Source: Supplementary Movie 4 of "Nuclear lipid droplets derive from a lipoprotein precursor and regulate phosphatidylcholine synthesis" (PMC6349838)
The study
The authors use cultured human hepatocarcinoma cells to ask where LDs found in the nuclear region come from and what they do. They distinguish LDs in the nucleoplasm from LDs inside the type I nucleoplasmic reticulum (NR), an extension of the inner nuclear membrane into the nucleus.

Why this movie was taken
To follow nuclear LDs and the NR in living cells that divide. Huh7 cells were preincubated with oleic acid for 24 h and filmed in the same medium, with no inhibitor. Three panels: left, LDs (LipidTox Red, red); middle, EGFP-LBR (green), a transmembrane protein marking the inner nuclear membrane and the NR; right, merge. Not every cell expresses EGFP-LBR. Spinning-disk confocal, one frame every 2 min; the printed clock runs from -120 to 484 min, with 0 min set at nuclear envelope reformation after mitosis. Scale bar 10 µm.

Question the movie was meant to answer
How do the LDs in the nuclear region and the NR compare before and after a cell divides?

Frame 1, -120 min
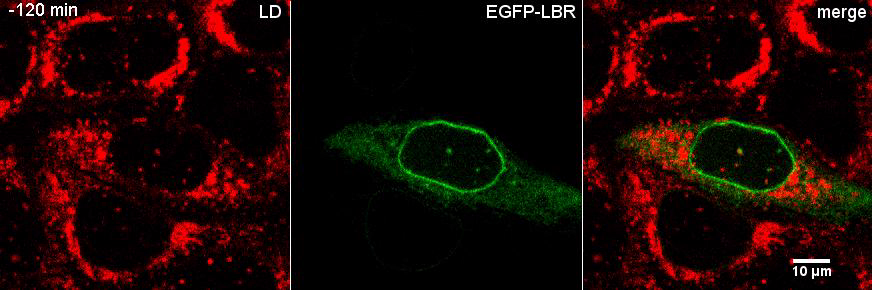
These hepatocarcinoma cells take up oleic acid and esterify it into neutral lipid, mainly triglyceride, which they store in LDs. Such droplets normally form at the ER. The outer nuclear membrane is continuous with the ER and joins the inner nuclear membrane at nuclear pores. LBR normally concentrates at the inner membrane by binding lamin B and chromatin, so it also marks type I NR, where that membrane extends into the nucleus. Mitosis will test this arrangement: the envelope breaks down, LBR typically disperses into the ER, and each daughter must rebuild its nucleus, so the movie can ask whether NR and nuclear LDs persist or have to form anew.

Now the EGFP-LBR-expressing cell is still in interphase, with a closed, smooth LBR rim. The weaker cytoplasmic LBR is probably ER-resident protein, some of it due to overexpression. LDs crowd the cytoplasm beside the nucleus, as in its neighbours, while the nucleus holds only a few. One LD coincides with a bright LBR spot well inside the rim, consistent with a droplet within NR cut in cross-section; other intranuclear LDs carry little or no LBR and may lie free in the nucleoplasm. A single optical plane cannot settle whether these structures connect to the envelope.

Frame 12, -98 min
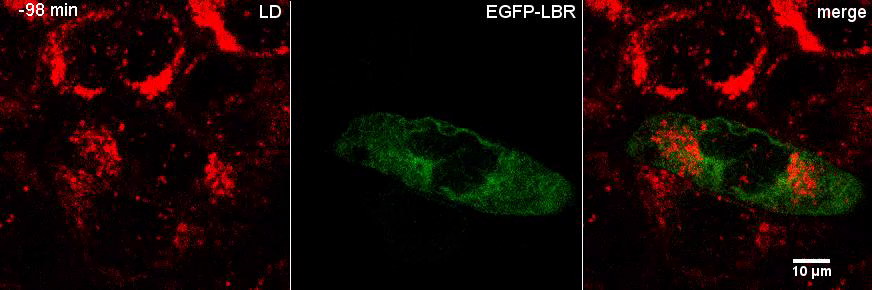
The EGFP-LBR cell has entered mitosis and dismantled its nuclear envelope. While the rim is still intact, short LBR-positive rods reach inward from it, strengthening the case that some intranuclear spots are NR continuous with the inner membrane. From about -110 min one end of the nucleus buckles inward against LBR-rich cytoplasm, and by -104 min the opposite end does too, each dent facing an LD cluster. In other cells a dynein- and microtubule-dependent mechanism tears the prophase envelope (PMC5974750); dents at opposite ends would suit two separated centrosomes, though neither is labelled here.

Between -106 and -102 min the closed rim gives way. Mitotic kinases typically phosphorylate lamins and LBR, loosening LBR's hold on lamina and chromatin so that it spreads into the ER. Here LBR fills the cytoplasm, leaving only wavy membrane strands beside a cleared zone, probably occupied by condensed chromosomes.

The LD that overlaps an LBR spot does so until about -104 min; by -98 min the discrete NR spots are gone, but LDs persist. Most cluster on either side of this zone, and a few lie within it without obvious LBR. With no envelope, those few are no longer nuclear, and their origin is uncertain because cytoplasmic LDs could have entered.

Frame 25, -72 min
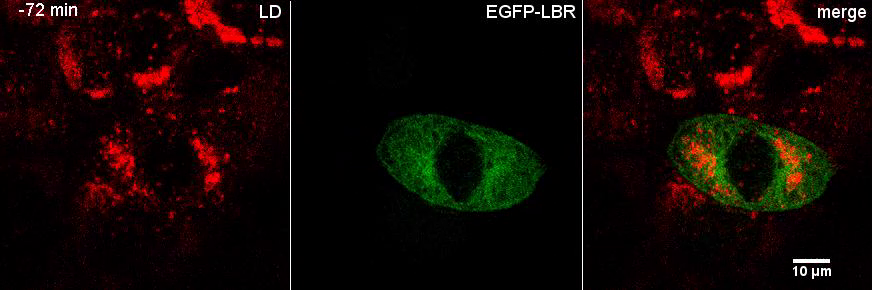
The cell is rounding up and organising its chromosomes for division, while the last recognisable envelope remnants merge into the mitotic ER. It shortens from roughly 60 to 45 µm as its ends retract; in other cells this reflects loosened adhesion and rising cortical tension. The wavy LBR strands fade between about -90 and -80 min, leaving LBR in a cytoplasmic network with fine streaks, probably ER sheets and tubules, some perhaps aligned with unlabelled microtubules.

The irregular LBR-free zone narrows into a lens lying across the cell's long axis, with LD clusters on both sides. This suits chromosomes congressing toward a metaphase plate, though the zone may also include ER-excluding spindle. No anaphase separation is visible some 30 min after envelope breakdown.

A few LDs appear in the zone at different positions, then almost none remain in this plane at -72 min. They may have been displaced or moved out of focus, so their loss cannot be inferred. No discrete NR is visible.

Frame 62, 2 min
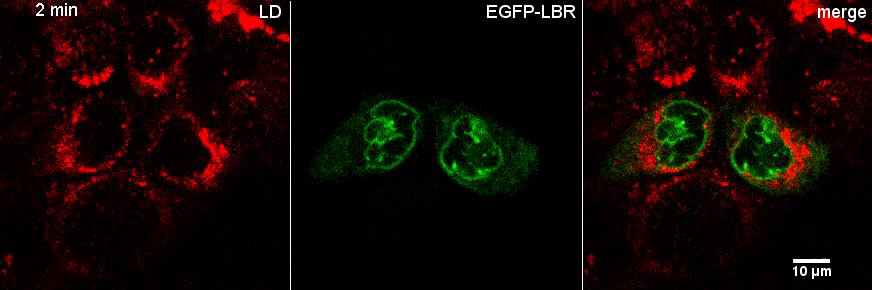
The cell has divided, and each daughter is rebuilding its nucleus, with LBR-rich membrane folded inside but almost no LDs. LBR stays ER-like through about -48 min. By -44 min the cell is pinching in the middle and LBR starts to gather beside the chromosome zone; by -42 min the cleavage furrow is a narrow neck holding some LDs, and by -40 min LBR strongly coats two separated chromatin masses. Anaphase, furrowing and the start of envelope assembly therefore fit within about 8 min. Falling mitotic kinase activity probably lets phosphatases restore LBR's binding to chromatin and lamin B, drawing ER membrane onto the chromosomes.

The lobed nuclei then swell, from roughly 7 by 13 µm to 14 by 19 µm in the left daughter, which triples its sectioned area. Nuclear import and chromatin decondensation probably drive this, as the rims become smoother and more complete by 2 min. Internal LBR folds and spots remain, perhaps membrane caught between chromosome lobes. Some may become type I NR, but LBR alone cannot exclude folds involving both membranes.

LDs went to both daughters, first mostly on the sides facing away from the sister, then around the rims. Their near absence inside suggests that reassembly largely excludes cytoplasmic LDs, although this is one optical plane.

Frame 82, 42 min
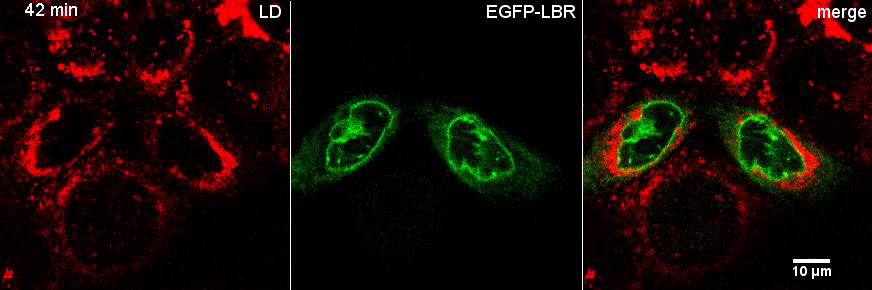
The daughters are settling back into interphase, and their nuclei keep LBR-rich internal membrane while remaining almost free of LDs. Both cells spread into tapered shapes, and the left nucleus changes from about 14 by 19 µm to 13 by 23 µm, the right one similarly, each along its cell's long axis. The sectioned area grows only slightly, from about 210 to 235 µm² on the left, so the fast early swelling has given way mainly to reshaping, probably by cytoskeletal forces as the cells readhere.

The left nucleus retains a large fold against its LD-rich side, closing off a small dark compartment there, and the right keeps branches reaching inward from the rim. Their persistence for 40 min favours stable NR-like structures over briefly trapped membrane, but their type remains unresolved.

LDs gather into a denser perinuclear crescent, perhaps through microtubule transport. LDs in neighbours also brighten abruptly near 12 min, which suits a small change of focal plane better than new lipid. Puncta show over the large neighbour's nucleus in this plane, although many may lie above or below it. The daughters' nuclei show far fewer, so internal membrane has returned without visible LDs here, and alone does not seem enough to produce them promptly.

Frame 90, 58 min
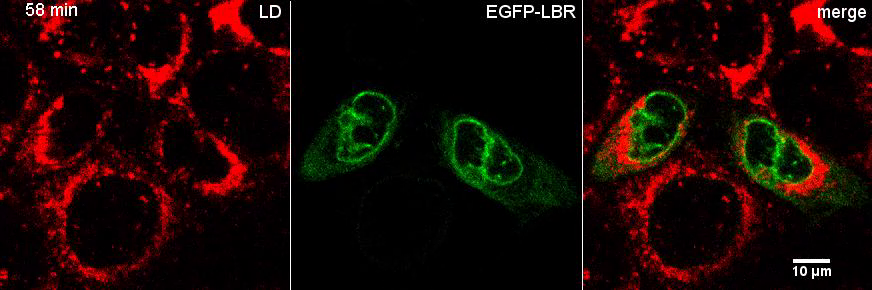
The daughters' nuclei remain in early interphase, still lobed and deeply folded, with LDs kept outside. In the right nucleus, a nearly continuous LBR partition across the nucleus replaces the scattered branches at 44 min. It then persists, and by 58 min the outline is pinched where it meets the rim, leaving two lobes. The left nucleus likewise keeps folded membrane on its LD-rich side. The partition appears within one frame, together with a sharpening of the large neighbour's outline and loss of many puncta from its nucleus, so a change of focal plane brought it into view. A pinched outline favours a cleft that also carries the outer membrane, probably left from incomplete merging of chromosome lobes, over pure type I NR.

Most LDs stay in crescents against the rims. A small group with diffuse LBR also sits in a dent of the right nucleus near the partition's end, separated from the dark nuclear interior by the rim. It is probably LD- and ER-bearing cytoplasm pressed into the envelope, so LDs lie close to the folds without being nuclear. A few puncta remain in the large neighbour's clearer section, so small LDs are still detectable.

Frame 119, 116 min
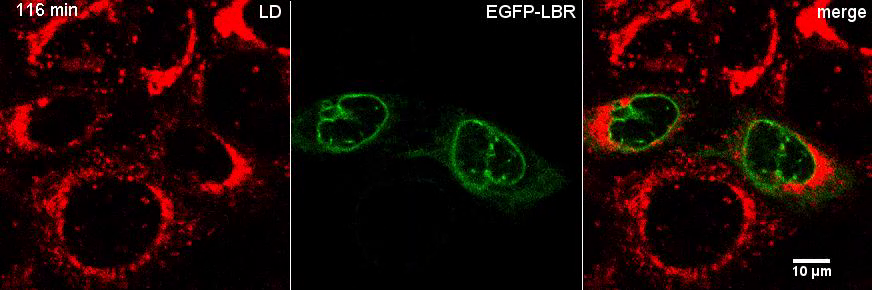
The daughters are expanding and rounding their nuclei while keeping internal membrane and almost no LDs inside. The right nucleus's sectioned area rises from about 255 to 300 µm² and its pinched outline becomes a smooth oval; continued import and lamina growth would do this. Its partition does not simply dissolve. It looks broken at 68 min, nearly continuous again from 72 to about 90 min, and split into LBR spots and short rods from 96 to 116 min. Such reversals suggest a lasting sheet seen at changing depth or tilt rather than steady remodelling, so the spots may be cross-sections of a fold.

LDs mixed with diffuse LBR stay in the dent near the partition's lower end, now overlapped by the envelope's outline, which fits cytoplasm lying under or within an indentation.

The left nucleus turns with its elongating cell and keeps a small LBR-lined lobule, with short rods along the rim. LDs pack into the notch beside this lobule yet stay outside LBR, showing how an envelope indentation can bring cytoplasmic LDs close without making them nuclear. Neither daughter shows clear LD accumulation in its NR-like structures.

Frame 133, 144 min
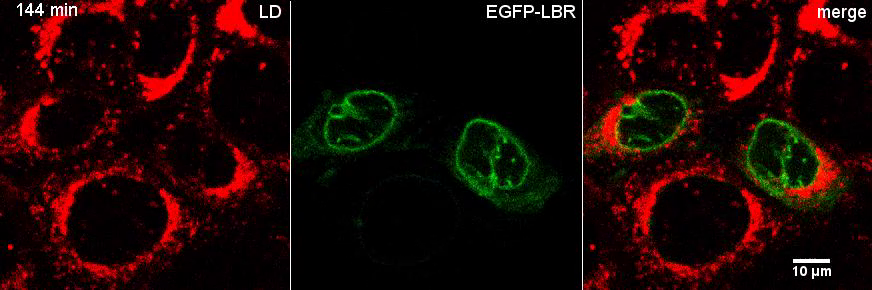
The daughters keep deep, LBR-lined folds more than two hours after their envelopes reformed, and their nuclei remain nearly free of LDs. In the right nucleus, the separate spots seen at 116 min become an almost continuous partition within 4 min, again meeting a pinched rim, and branched membrane still rises from that rim at 144 min. The LD-containing dent beside it disappears from view in the same few minutes. So fast a joint change suggests a lasting sheet moving in and out of the optical plane. The left nucleus also keeps its lobule and internal strands, including an arched fold near its rim.

LDs stay outside both rims. The left daughter's crescent becomes thinner and denser against its nucleus, probably repacking existing droplets as the cell changes shape.

A thin LBR-containing process reaching from the right daughter toward its sister, along the large neighbour, dims and becomes patchy after about 130 min. It is probably an ER-filled tail or remnant of the cytokinetic bridge. Its faint pieces suggest that it is leaving the thin optical section at least in part, and abscission cannot be established.

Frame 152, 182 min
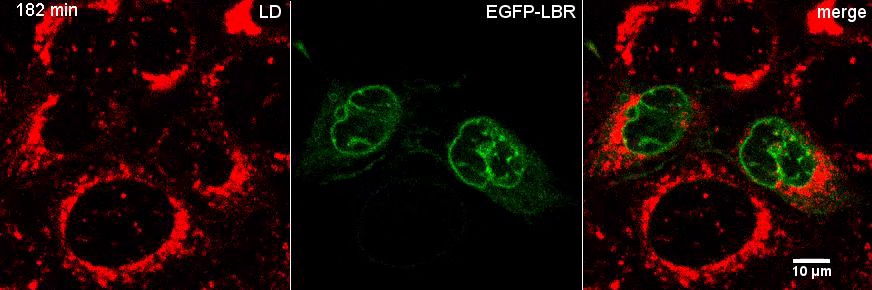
The daughters keep their folded envelopes three hours after reassembly, while the LDs outside them loosen and spread. In the left daughter, the compact crescent becomes a granular band that fans into the cytoplasm from about 164 min. A smaller LD group on the nucleus's opposite side changes shape, then fades from this plane. This suggests existing droplets are redistributing, perhaps along microtubules, as the cell spreads.

The right nucleus keeps its partition through 180 min, with LBR spots mainly in the LD-rich half. At 182 min it looks more deeply lobed and spotted. At the same moment LBR haze rises within both nuclei, and LD puncta over the large neighbour's nucleus jump from one or two to several, so a shift of focal plane across the field explains much of this. Faint LD signal near some LBR spots therefore cannot be called new or intranuclear.

Thin LBR-positive processes between the sisters are traceable again from about 148 min and remain so, although they never form one unbroken line for long.

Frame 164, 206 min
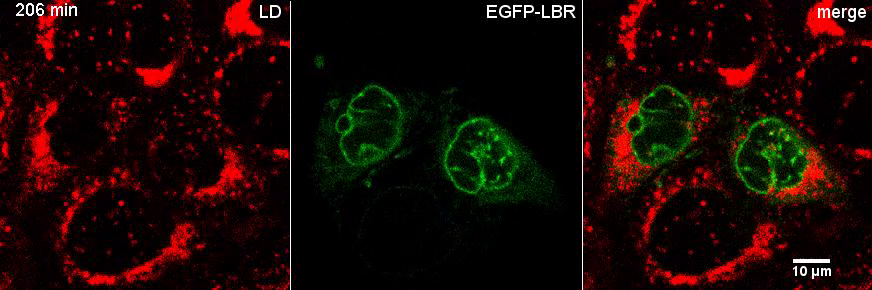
The daughters are keeping their internal nuclear membrane, and both nuclei now show a few small LDs beside it, but in a different optical section. In the right nucleus, the partition persists as a seam rising from the pinched rim and ending in a branched head, surrounded by separate LBR spots and rods, while the outline becomes rounder. These spots last more than 20 min beneath a sharp rim and fit NR in cross-section. Small LD puncta lie on the seam, at its head and among the spots. They appeared with the plane change at 182 min and then stayed, so they may have been present earlier just out of view. They could mark droplets in NR, but a cytoplasmic cleft or LDs just out of plane could look the same.

The left nucleus gains about three detectable puncta where there had been almost none, with the same reservation. Its lobule shows as a closed LBR ring about 4 µm wide, set in the envelope notch. It can be followed back to the LBR-lined compartment present since soon after division, and is probably a narrow-necked nuclear lobule or a micronucleus; without a DNA label these cannot be separated. LDs press against it but its interior stays empty, so the envelope still excludes the neighbouring droplets.

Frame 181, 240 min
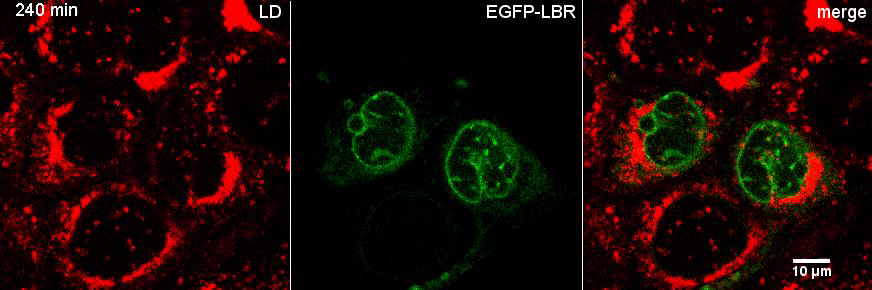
The daughters are now holding a fairly stable nuclear architecture, and both nuclei keep internal membrane with a few LDs beside it. In the right nucleus, LBR spots, rods and seam persist through 240 min beneath a sharp rim, and small LD signals recur among them and along the seam at a steady ten or so per section. This recurrence makes chance overlap less likely, but the LDs could still lie in NR or in a cytoplasmic cleft, and no clear accumulation follows. Its sectioned area has reached about 340 µm², so the nucleus is still growing through early interphase.

The left nucleus keeps its closed LBR ring, still empty of LDs although they press against it. A smaller LBR ring outside it becomes clearer from about 218 min, possibly a micronucleus or part of a lobule leaving the plane.

The right daughter sends a thin LBR-containing process along the edge of the large neighbour from about 214 min, probably ER drawn into a cell extension. Its LDs compact into a dense crescent, while the left's loosen by 240 min, probably redistribution of existing droplets. The large neighbour retains several puncta within its nuclear outline, one in nearly the same place throughout, so some may be nuclear LDs rather than passing cytoplasmic ones.

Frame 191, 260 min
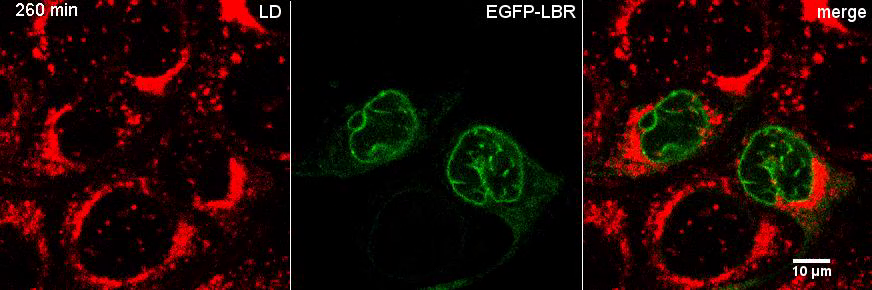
The right daughter's internal membrane is holding small LDs in place rather than meeting them by chance. One LD signal stays on the same stretch of the seam through 260 min, and another recurs at an isolated LBR spot in the opposite half, while the spots and rods largely keep their arrangement. The seam LD lies in line with the pinched rim, where the cytoplasmic crescent presses into the notch, so it may sit in a cleft open to the cytoplasm. The isolated spot is a better candidate for an LD in NR, though its membrane could connect out of plane. Neither site clearly gains lipid.

The left nucleus now shows five or six small LDs per section, up from about three near 200 min, with one recurring at the end of its curved fold. No comparable change of plane accompanies this rise, so some may be newly arrived or formed there. Its LBR ring keeps a distinct wall in the notch and stays LD-free as the cell stretches.

Several puncta keep their relative positions in the large neighbour's nucleus, strengthening the case that it holds nuclear LDs. The right daughter's thin process lengthens around that neighbour.

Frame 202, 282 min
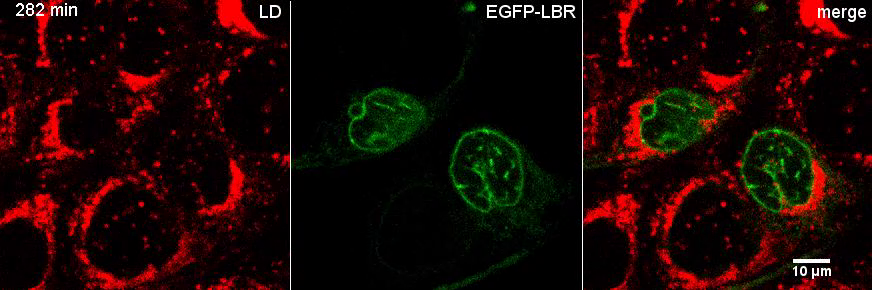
The left daughter is polarising, while both daughters keep the folded envelopes they rebuilt after mitosis. A thin LBR-containing process becomes visible from about 268 min, and its swollen end moves roughly 5 µm away from the nucleus by 282 min. It is probably an ER-filled protrusion, though a trailing tail shifted by neighbouring cells could look similar. The nucleus tapers toward it, perhaps under cytoskeletal force, and LDs gather at that end.

There, LD signal overlaps a blurred stretch of rim, and small signals lie beside nearby LBR strands. The diffuse LBR suggests a sloping envelope with cytoplasmic LDs above or below it, so NR entry cannot be claimed. The ring in the opposite notch stays closed and LD-free throughout.

The right nucleus keeps its seam, rods and spots, with sparse associated LDs and no clear lipid gain. The right daughter's own process around the large neighbour loses its visible link to the cell body by about 278 min, leaving a separate bright length, so it has probably thinned, been pulled back or left the plane. The cytoplasmic crescent thins slightly, probably through redistribution.

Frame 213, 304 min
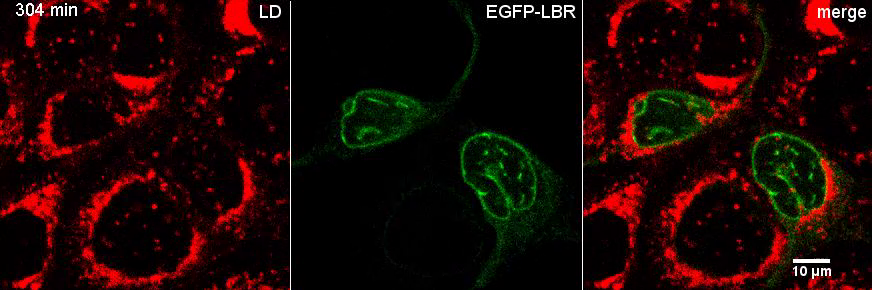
Both daughters are now polarising, but their nuclei keep much the same internal membrane with little LD inside. The left daughter's LBR-containing process persists but now runs out of the field, its swollen end no longer visible, so further extension cannot be measured. Its nucleus tapers slightly more along that axis. The right nucleus lengthens obliquely, from about 23 to 25 µm, as its cytoplasm draws out from about 296 min into a thick LBR-containing tail beside the large neighbour, along the side where its thinner process ran before. Traction on the nucleus through the cytoskeleton could explain this coupling, though neither is labelled.

In the left nucleus, the LBR haze clears by 300-304 min and the rim sharpens, supporting my view that a sloping envelope blurred it. The LDs at its tapered end now lie mostly outside or at the rim. A straight strand and a curved fold persist, with only small LD signals beside them; the ring narrows but remains LD-free.

The right nucleus keeps its seam and spots without clear lipid gain, while its cytoplasmic crescent thins, probably as LDs redistribute. The large neighbour still holds its puncta.

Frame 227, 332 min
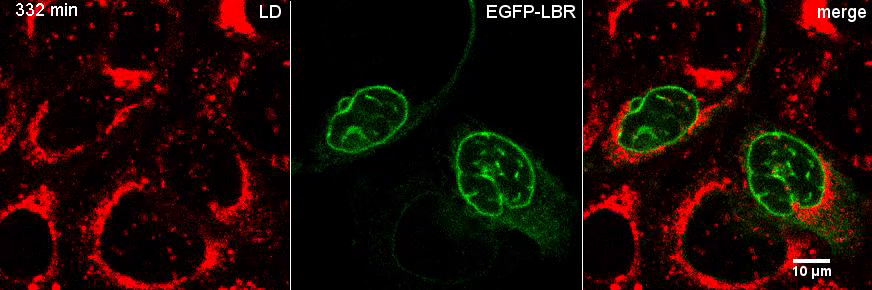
Both daughters are relaxing from their stretched shapes, and their nuclei round up while keeping internal membrane. The right daughter's tail beside the large neighbour shortens and broadens into a wide cytoplasmic lobe, and its nucleus goes from an oblique oval to a rounder, still notched outline. The left nucleus loses its taper by about 322 min even though the long process persists, so rounding there probably reflects less local pull rather than retraction of the process.

As the left rim closes smoothly, the LDs that blurred into its tapered end line up mostly outside it, which favours their being cytoplasmic. A few small LD puncta recur inside, in a row beside the straight strand, at the upper rim and at the end of the curved fold, plausible NR-associated LDs that may lie just out of plane. The LBR ring remains LD-free.

In the right nucleus, the partition becomes more branched centrally, with small LD signal at the branch point. LDs also pack into the pinched notch, favouring a cleft open to the cytoplasm there over pure type I NR.

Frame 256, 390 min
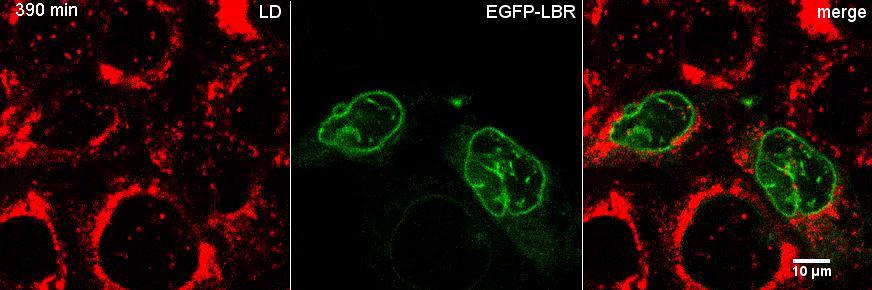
The daughters' internal nuclear membrane keeps its small LDs at a steady level, even as the cytoplasmic LDs around it disperse. In the left nucleus, LD puncta stay lined up along the straight LBR strand through 390 min, and one remains at the end of the curved fold. This is a good case for LDs associated with NR, though one optical plane cannot show whether they lie within its lumen, and their number does not rise. Around 370-384 min this nucleus also folds inward from its lower side, where LBR-rich haze reaches the interior, before the rim closes again by 390 min; transient indentation or tilt could explain this.

In the right nucleus, LD signal persists at the branch point and along the partition while the dense cytoplasmic crescent breaks up and the notch loses most of its LDs. The internal LDs are therefore not simply the edge of that crescent, although a cleft could still have trapped them. LBR haze spreads over one half from about 380 min, suggesting that the envelope slopes through the plane there.

The left daughter's long process shortens back into the field by about 352-360 min and is gone by 380 min, probably retracting as adhesion is lost. An LBR-positive bead on a thin thread appears between the sisters, perhaps a retraction fibre or bridge remnant.

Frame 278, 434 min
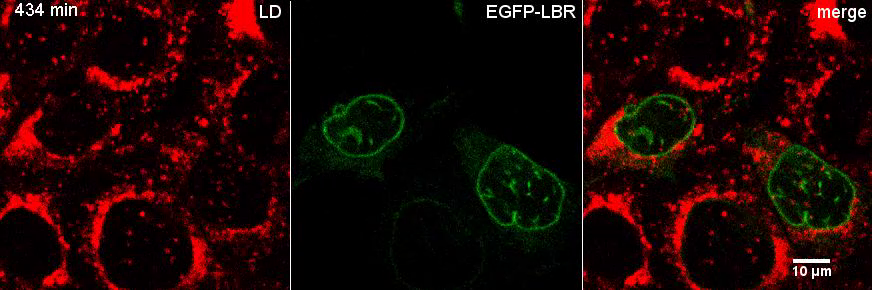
The right daughter's nucleus moves about 5 µm away from the sister, and its partition again gives way to isolated NR-like elements in this plane. The branched partition lasts through about 404 min, thins by 426 min, and at 434 min leaves rods and spots plus a short stub rising from the rim, beneath a smoother outline. LBR haze that had covered one half of the nucleus clears at the same time, and the partition has returned before, so a sheet tilting out of plane as the nucleus shifts is more likely than its removal. LBR-containing cytoplasm now trails on the sister-facing side, suggesting that the cytoskeleton is moving the nucleus within the cell.

Small LD puncta stay near the thinning partition and then among the rods and spots, at much the same number, so the change of membrane pattern is not matched by clear gain or loss of droplets. In the left nucleus, LD signal recurs near the upper strand and the curved fold persists, while cytoplasmic LDs regather into a dense cluster on the side away from the sister. The intercellular bead fades to faint streaks by 398 min, its fate uncertain.

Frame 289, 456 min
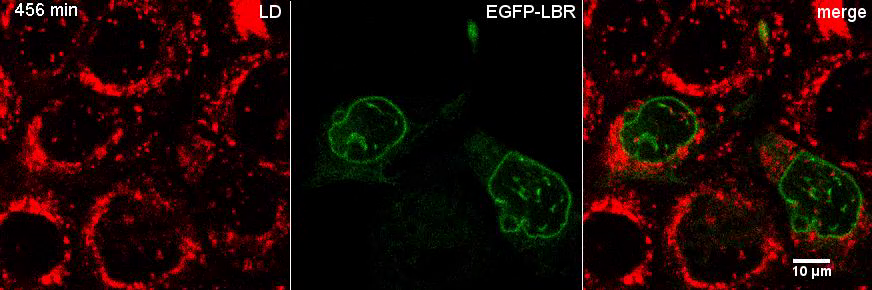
The right daughter's nucleus shows a changing fold at its notch while it moves slightly farther from its sister. From about 448 min the notch looks longer and branched, and at 456 min LBR nearly encircles a pocket there. Cytoskeletal pull on an unevenly stiff lamina could deepen a lobule this way, but the change is quick and this nucleus's sheets have come and gone before, so a tilting nucleus exposing an existing fold fits better. Small LDs remain among its rods and spots. In the left nucleus, an LD recurs beside the curved fold, still without accumulation, and the outside cluster thins into a band hugging the rim.

The large neighbour, weakly LBR-positive, is probably entering mitosis. From about 440 min LBR streaks cross its nucleus, spreading from a side where LBR- and LD-bearing cytoplasm pushes inward, then its faint rim gives way to haze by 456 min. The same sequence, denting and then loss of the rim, took the daughters' mother into mitosis over 8 min. The daughters' rims stay sharp, so a whole-field focus shift is unlikely, but a local view of its wrinkled nuclear surface remains possible.

An LBR-positive body containing LD signal also moves about 6 µm into the field, probably a cell process or fragment.

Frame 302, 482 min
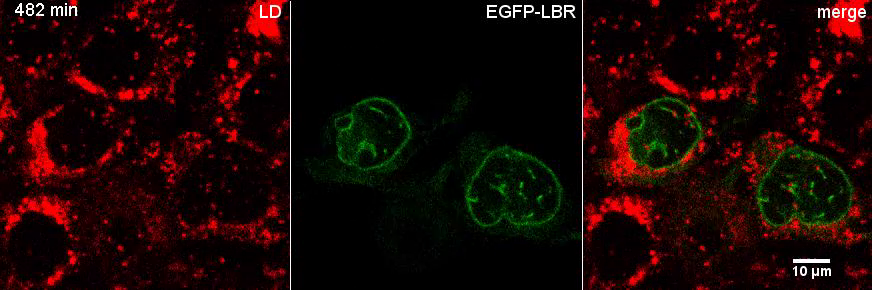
The large neighbour has probably entered mitosis. The LD ring that outlined its nucleus breaks up by 464 min, droplets spread through the former nuclear area, and by 482 min little more than haze and scattered puncta remain there. Envelope breakdown would remove the barrier holding LDs outside, and rounding would lift the cell out of this plane. The daughters' rims stay sharp, arguing against a whole-field focus shift, but without a DNA label or visible division this remains an inference.

As the neighbour's LDs fade, the right daughter's nucleus shifts about 4 µm back toward its sister and becomes a broader, rounder oval, perhaps as local crowding changes. Its nearly encircled pocket opens to a simple notch by 460 min, as a tilting nucleus would show. Rods, spots and a branched strand persist, with small LDs among them.

In the left nucleus, LDs stay beside the straight strand and curved fold, while the ring remains LD-free. The sectioned nuclei have reached about 310 µm² on the left and 430 µm² on the right, about 1.5 to 2 times their size just after reassembly. Eight hours on, NR-like membrane is well established, but its LDs remain small.

